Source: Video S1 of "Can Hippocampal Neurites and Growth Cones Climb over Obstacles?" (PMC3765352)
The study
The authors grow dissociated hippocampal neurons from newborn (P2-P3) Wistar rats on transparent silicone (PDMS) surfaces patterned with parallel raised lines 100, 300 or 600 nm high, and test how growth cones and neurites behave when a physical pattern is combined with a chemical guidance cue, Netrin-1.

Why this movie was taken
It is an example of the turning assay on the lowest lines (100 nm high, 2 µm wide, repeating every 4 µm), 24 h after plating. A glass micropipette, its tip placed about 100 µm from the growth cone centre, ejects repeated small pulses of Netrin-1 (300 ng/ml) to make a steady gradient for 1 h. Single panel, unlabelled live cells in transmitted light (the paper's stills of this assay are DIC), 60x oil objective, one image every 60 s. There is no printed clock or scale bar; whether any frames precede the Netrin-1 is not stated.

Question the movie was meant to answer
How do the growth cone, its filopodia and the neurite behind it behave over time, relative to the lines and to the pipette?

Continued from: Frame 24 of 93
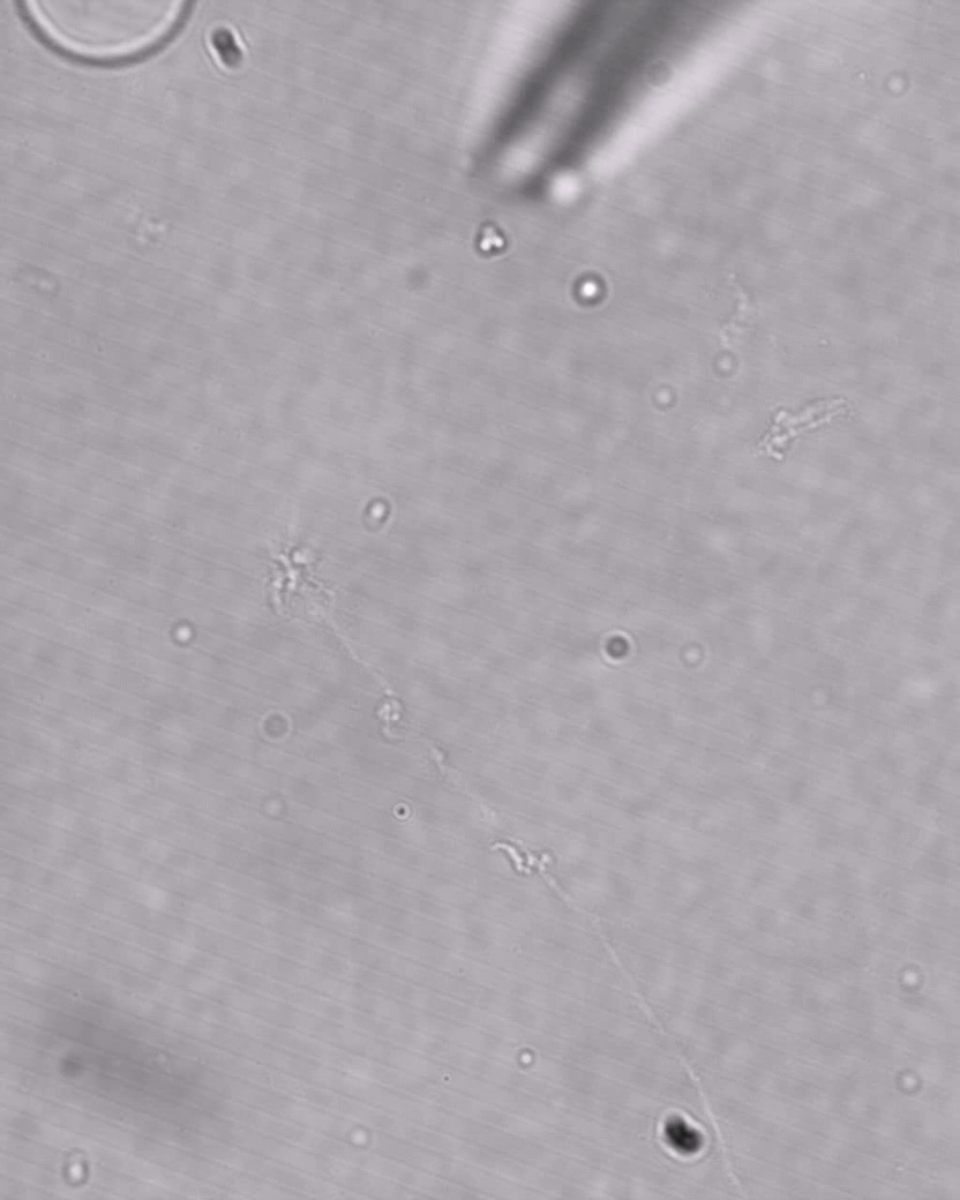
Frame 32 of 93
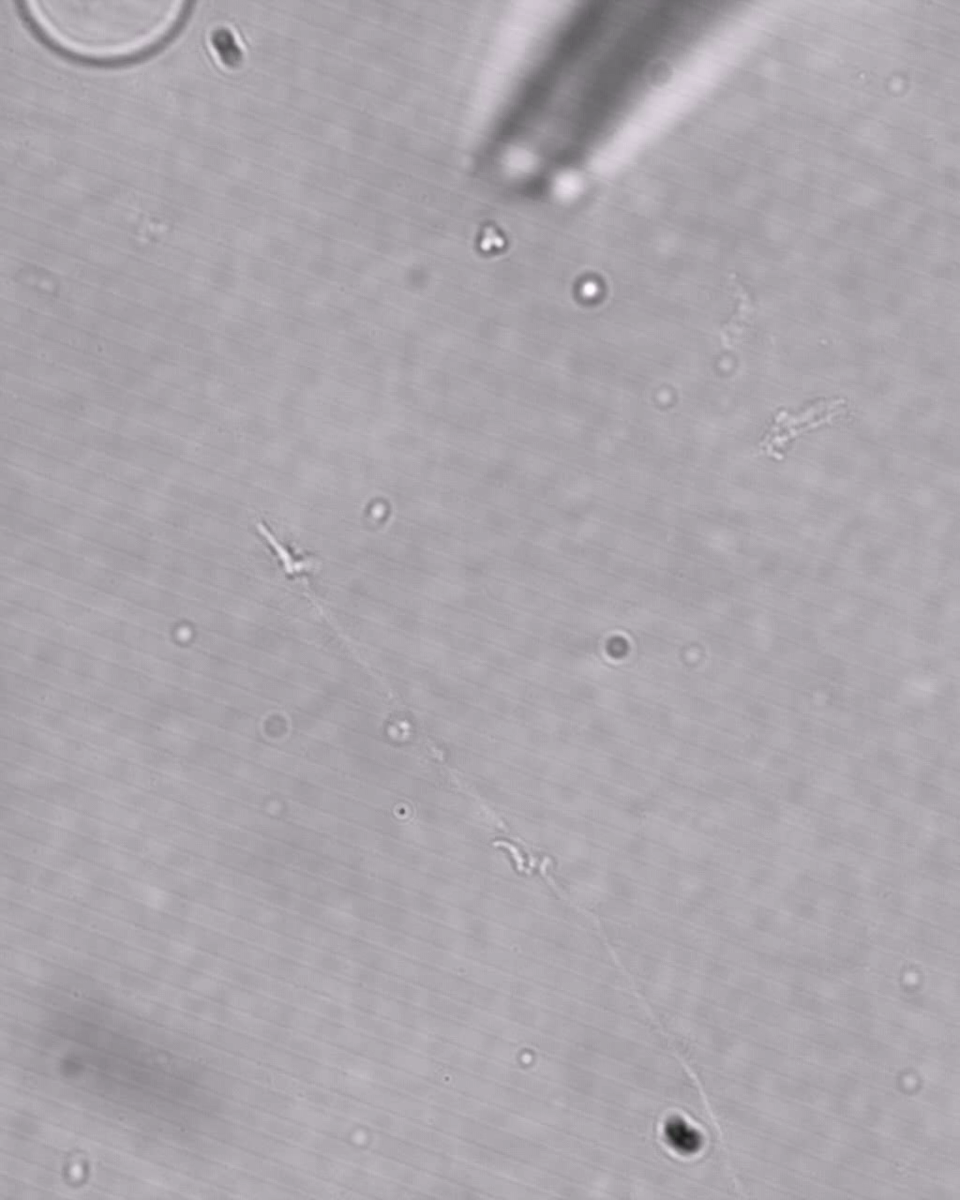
The growth cone makes one clear excursion toward Netrin-1, then loses it. It first gathers its short protrusions into a few long filopodia that cross the ridges and lean toward the pipette, while the brightest part of its hub sits 1-2 µm farther back. Those filopodia are then lost and the cone rounds up into a compact hub with short spikes. By the end it has put out a thick process about 4-5 µm long, pointing forward and away from the pipette, while its hub has barely gained ground.

The process is probably a bundle of actin filopodia or a narrow new front; whether microtubules have entered is not visible. The pipette-side lean was probably never anchored firmly enough to become a turn, so searching still explains the behaviour best. These changes span only three separate images.

The swelling takes another rearward step of about 1.5 µm, then stays put beside the kink in the shaft, supporting intermittent transport. The shaft's route across the ridges is unchanged.

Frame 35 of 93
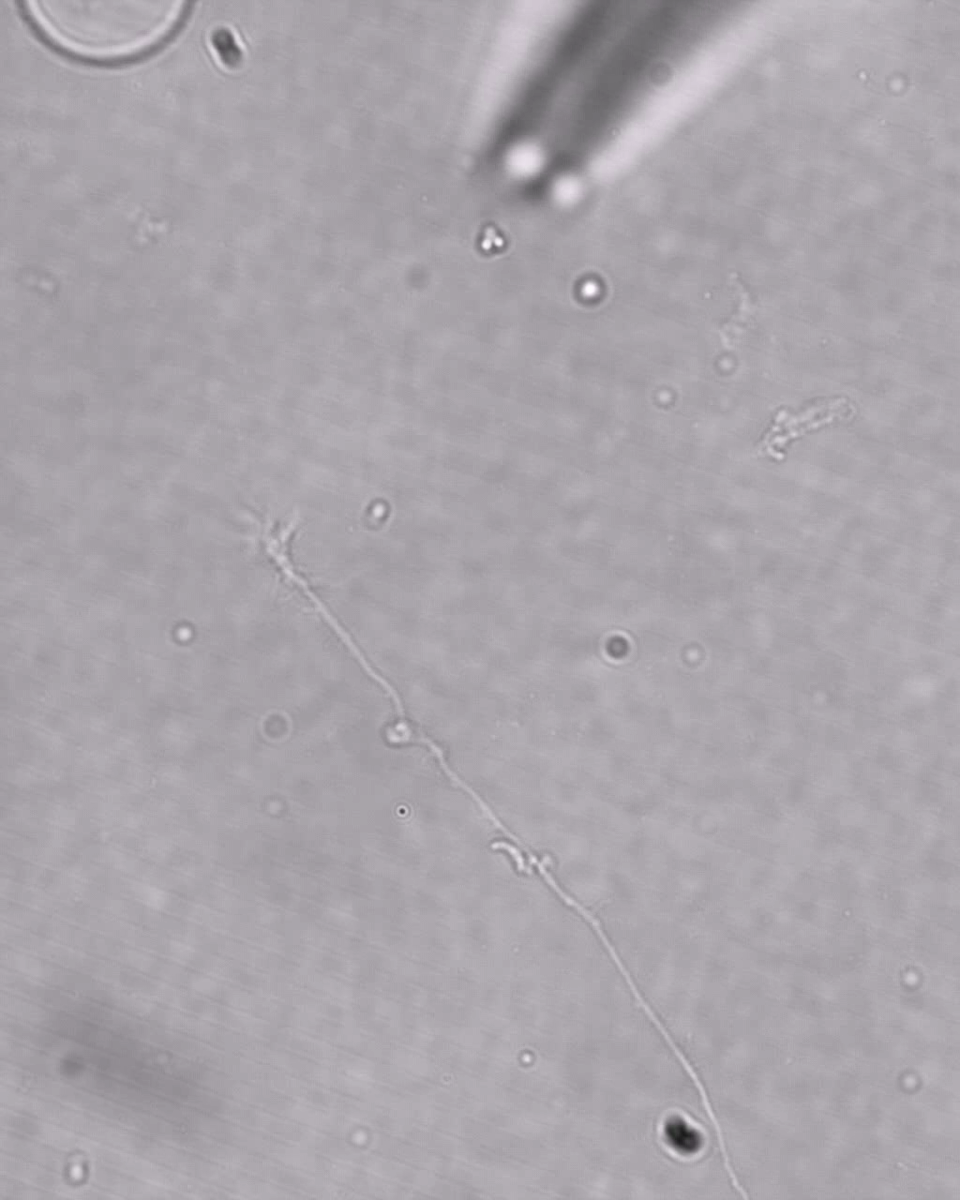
The growth cone has probably begun turning its narrow forward process into new neurite. In the one new image its hub lies about 2 µm farther forward, along the line of that process, and a splayed fan of filopodia has replaced the single thick tip. The front edge gains little, so the cone's contents seem to have caught up with ground already explored. In growth cones generally this involves microtubules and organelles entering an adhered protrusion. It supports my reading of the process as a new front, although a focus shift from the ridges to the neurite makes the step size uncertain.

The filopodia straddle the neurite's axis, some leaning toward the pipette and others away, so this is advance without a Netrin-1 turn.

The shaft is now sharply visible, continuous across the ridges, confirming its earlier faintness was optical. The swelling has not moved, but sits beside a slight bend rather than clearly within the shaft, making attached cargo possible again.

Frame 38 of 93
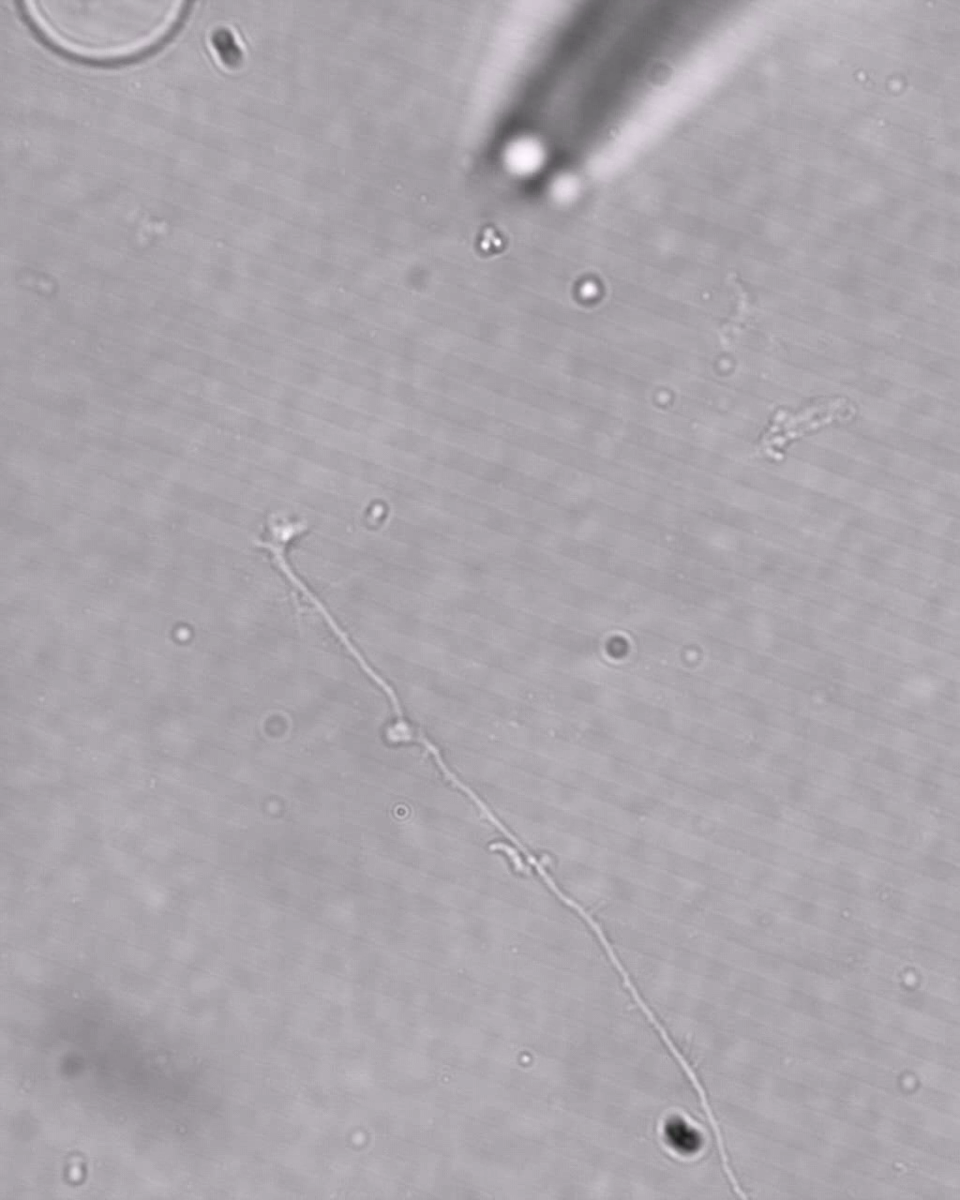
The growth cone makes its first displacement of the hub itself toward the pipette side. In the single new image, its thickest part has shifted about 2.5 µm forward and toward the pipette, so the tip now kinks off the shaft's line. The fine filopodia that splayed on both sides give way to a compact head with short, blunt lobes, probably small lamellipodia or ruffles, while a short process remains on the far side.

Behind the head, the formerly ragged neck is smoother and joins the shaft cleanly, though a fringe of fine filopodia stays attached farther back on the side away from the pipette. This supports the idea that the process is becoming neurite. Stronger adhesion or less actin retraction on the Netrin-1 side could produce the kink, but earlier leans toward the pipette were lost. A refocus onto the ridges also accompanies the change, so it is a candidate turn only.

The tip bends across the ridges rather than following them. The swelling and older shaft stay put.

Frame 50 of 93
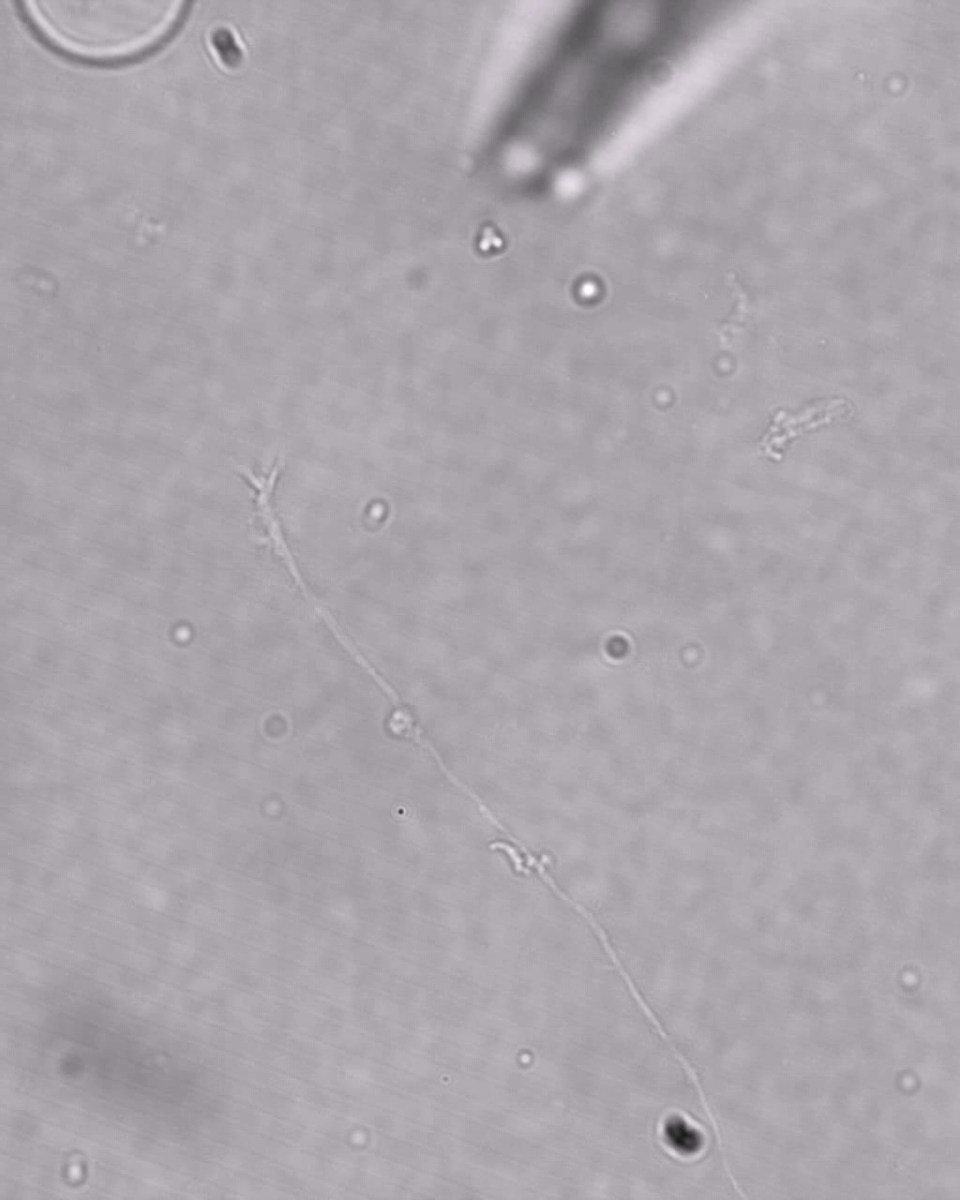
The growth cone turns a compact pause into renewed extension, and the neurite behind it takes on a bend. Its rounded head opens into a fan of filopodia reaching forward and toward the pipette. The hub moves up into this fan, and the filopodia swing mostly to the side away from the pipette. By the end it has narrowed to a neck with a forked tip, roughly 5 µm ahead of the old head, still crossing the ridges. A ragged fringe along the neck probably marks filopodia left behind as the cone's core advanced. Adhesion at the front probably let the core follow, as at the earlier step.

The kink of the tip itself was not sustained, but the new segment now lies about 10-15° to the pipette side of the shaft behind it. The bend's corner sits beside the fringe of flank filopodia, which may have anchored the shaft there while the front part swung over. The segment points well short of the pipette, and filopodia were lost on that side too, so Netrin-1 attraction remains possible but weak.

The swelling creeps about 1.5 µm back toward the cone, its rearward drift halted. The older shaft keeps its route, and its fainter outline accompanies a focus change.

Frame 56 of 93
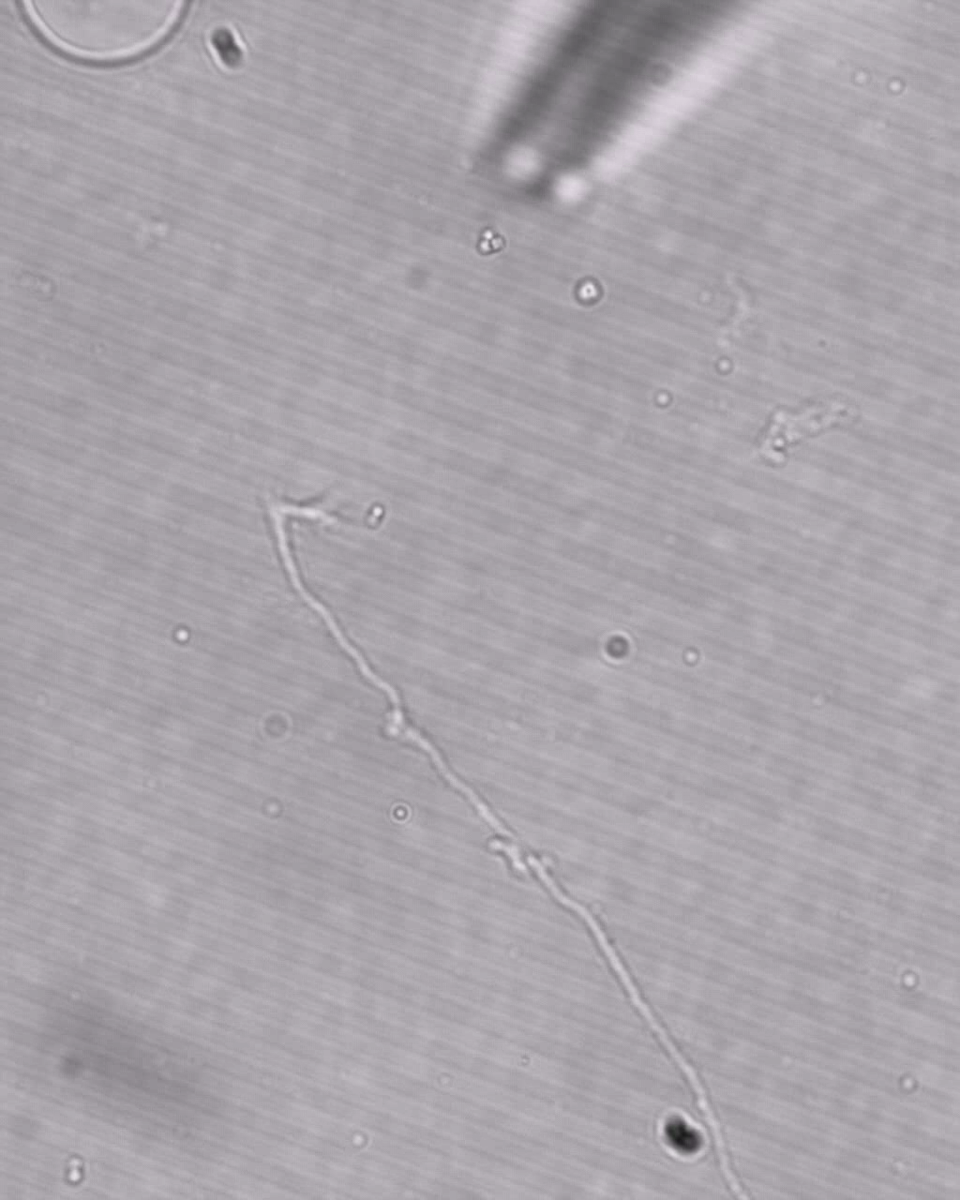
The growth cone swaps its forward probing for a long sideways protrusion. The forked tip first closes into a tight forward bundle, while one fine filopodium reaches toward the pipette. The front then falls back about 4 µm, and a process roughly 6-7 µm long leaves the hub sideways and slightly backward, with finer filopodia splayed from it. Loss of the forward adhesions and fresh actin assembly on the flank probably produce this switch, though an existing bundle could also have swung over. Only two new images cover it, so its speed is hidden.

The process lies on the Netrin-1 side but points about 60° away from the tip's direction, and nearly follows the ridges, within about 10°. This is the strongest candidate yet for ridge guidance, perhaps combined with a chemical bias, but it is one protrusion and not yet a turn of the neurite. The neurite's own bend toward the pipette side has sharpened to about 20-25°.

The older shaft still crosses the ridges on the same route. Its bolder outline comes with refocusing, so thickening cannot be inferred.

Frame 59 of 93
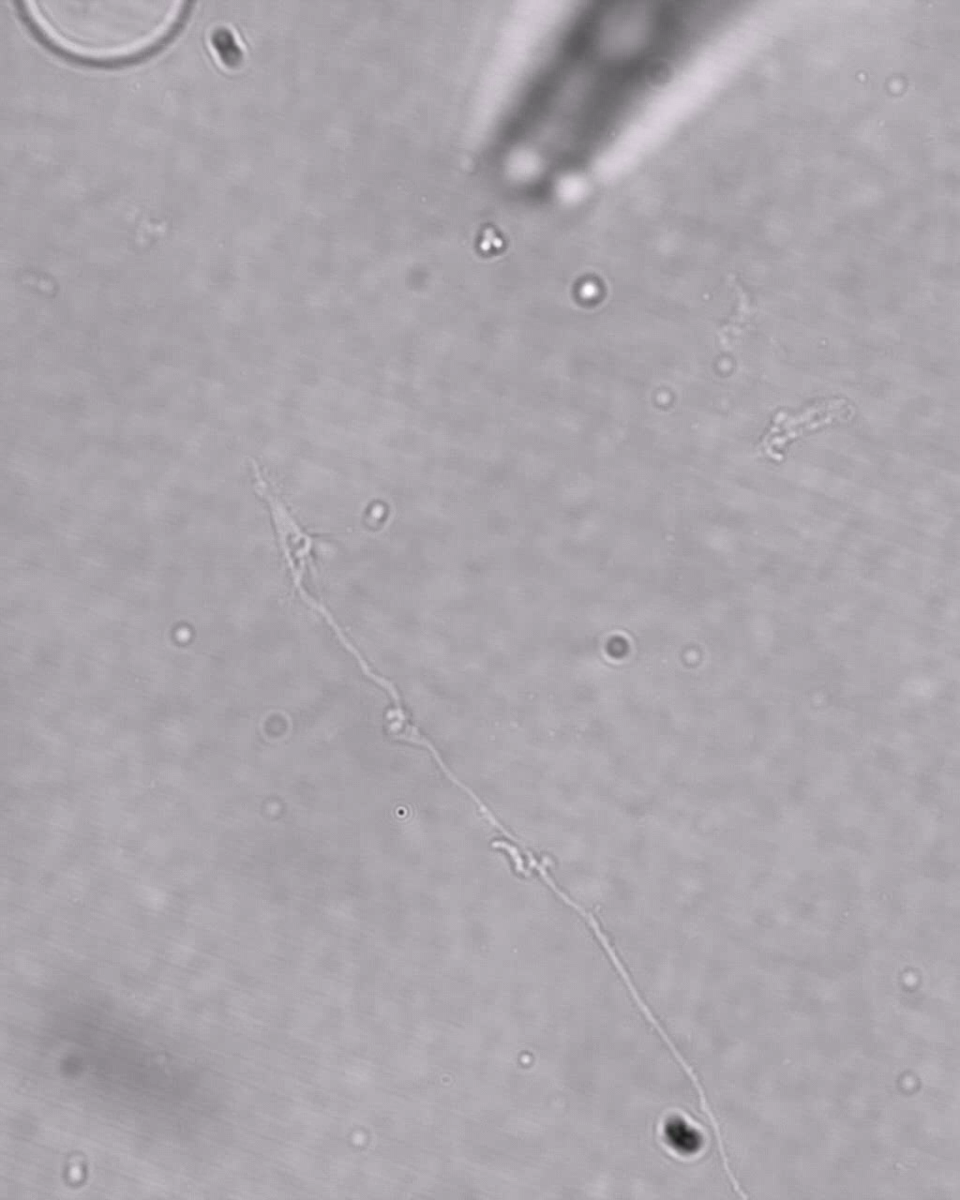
The growth cone abandons its sideways probe and returns to its original heading. The earlier image is repeated, so how long the process lasted is unknown; in the one new image, the process along the ridges is reduced to a short stub. Its actin was probably dismantled or pulled in after adhesions released, and the small loop at its base may be recovered membrane or a vesicle.

The cone now has a flattened, triangular base narrowing to a forward process that ends roughly 5 µm beyond the old right-angle corner. It points across the ridges and away from the pipette side. The thick hub, however, lies about 3-4 µm behind that corner, so the front has extended while the core has fallen back and spread over shaft that had looked solid. Refocusing has blurred the ridges out, so some of this thin membrane may have been present but unseen.

The process I called the strongest candidate for ridge guidance was therefore not consolidated, and Netrin-1 did not stabilise it either. The shaft and swelling keep their positions.

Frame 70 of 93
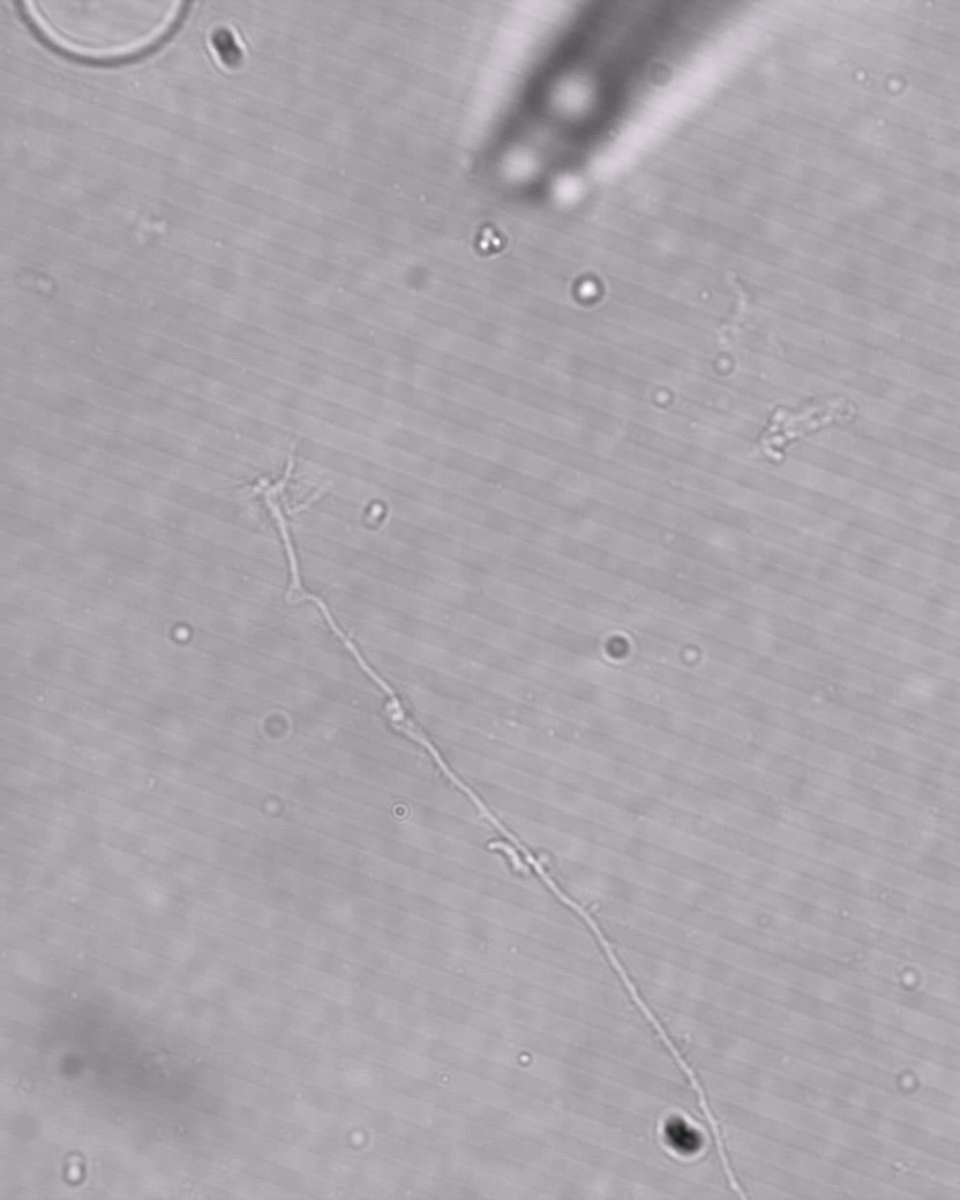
The growth cone pulls its spread membrane back into solid neurite. In the first new image its hub jumps about 5 µm forward, returning to ground it already held before the sideways probe. The triangular base narrows into a smooth segment, and the leftover flank filopodia disappear over the next minutes. Probably adhesions at the front held while microtubules and organelles moved back in and lateral membrane was withdrawn. The hub stays near this position as the ridges come into focus, so this is not just an optical effect. The core's earlier fall-back now looks like a temporary lag, and this is recovery rather than new advance.

The segment lies roughly 25° to the pipette side of the shaft behind it, now crossing the ridges at about 55°. This fits weak Netrin-1 attraction but still points well short of the source. A filopodium about 8 µm long aims within some 15° of the pipette, then is lost as the cone compacts and settles slightly back. The cone ends with a fresh fan, fuller on the pipette side but also reaching away, so searching continues.

On the outer side of the bend, a small blunt bump about 1 µm long has appeared, a possible new side protrusion. The swelling and older shaft stay put.

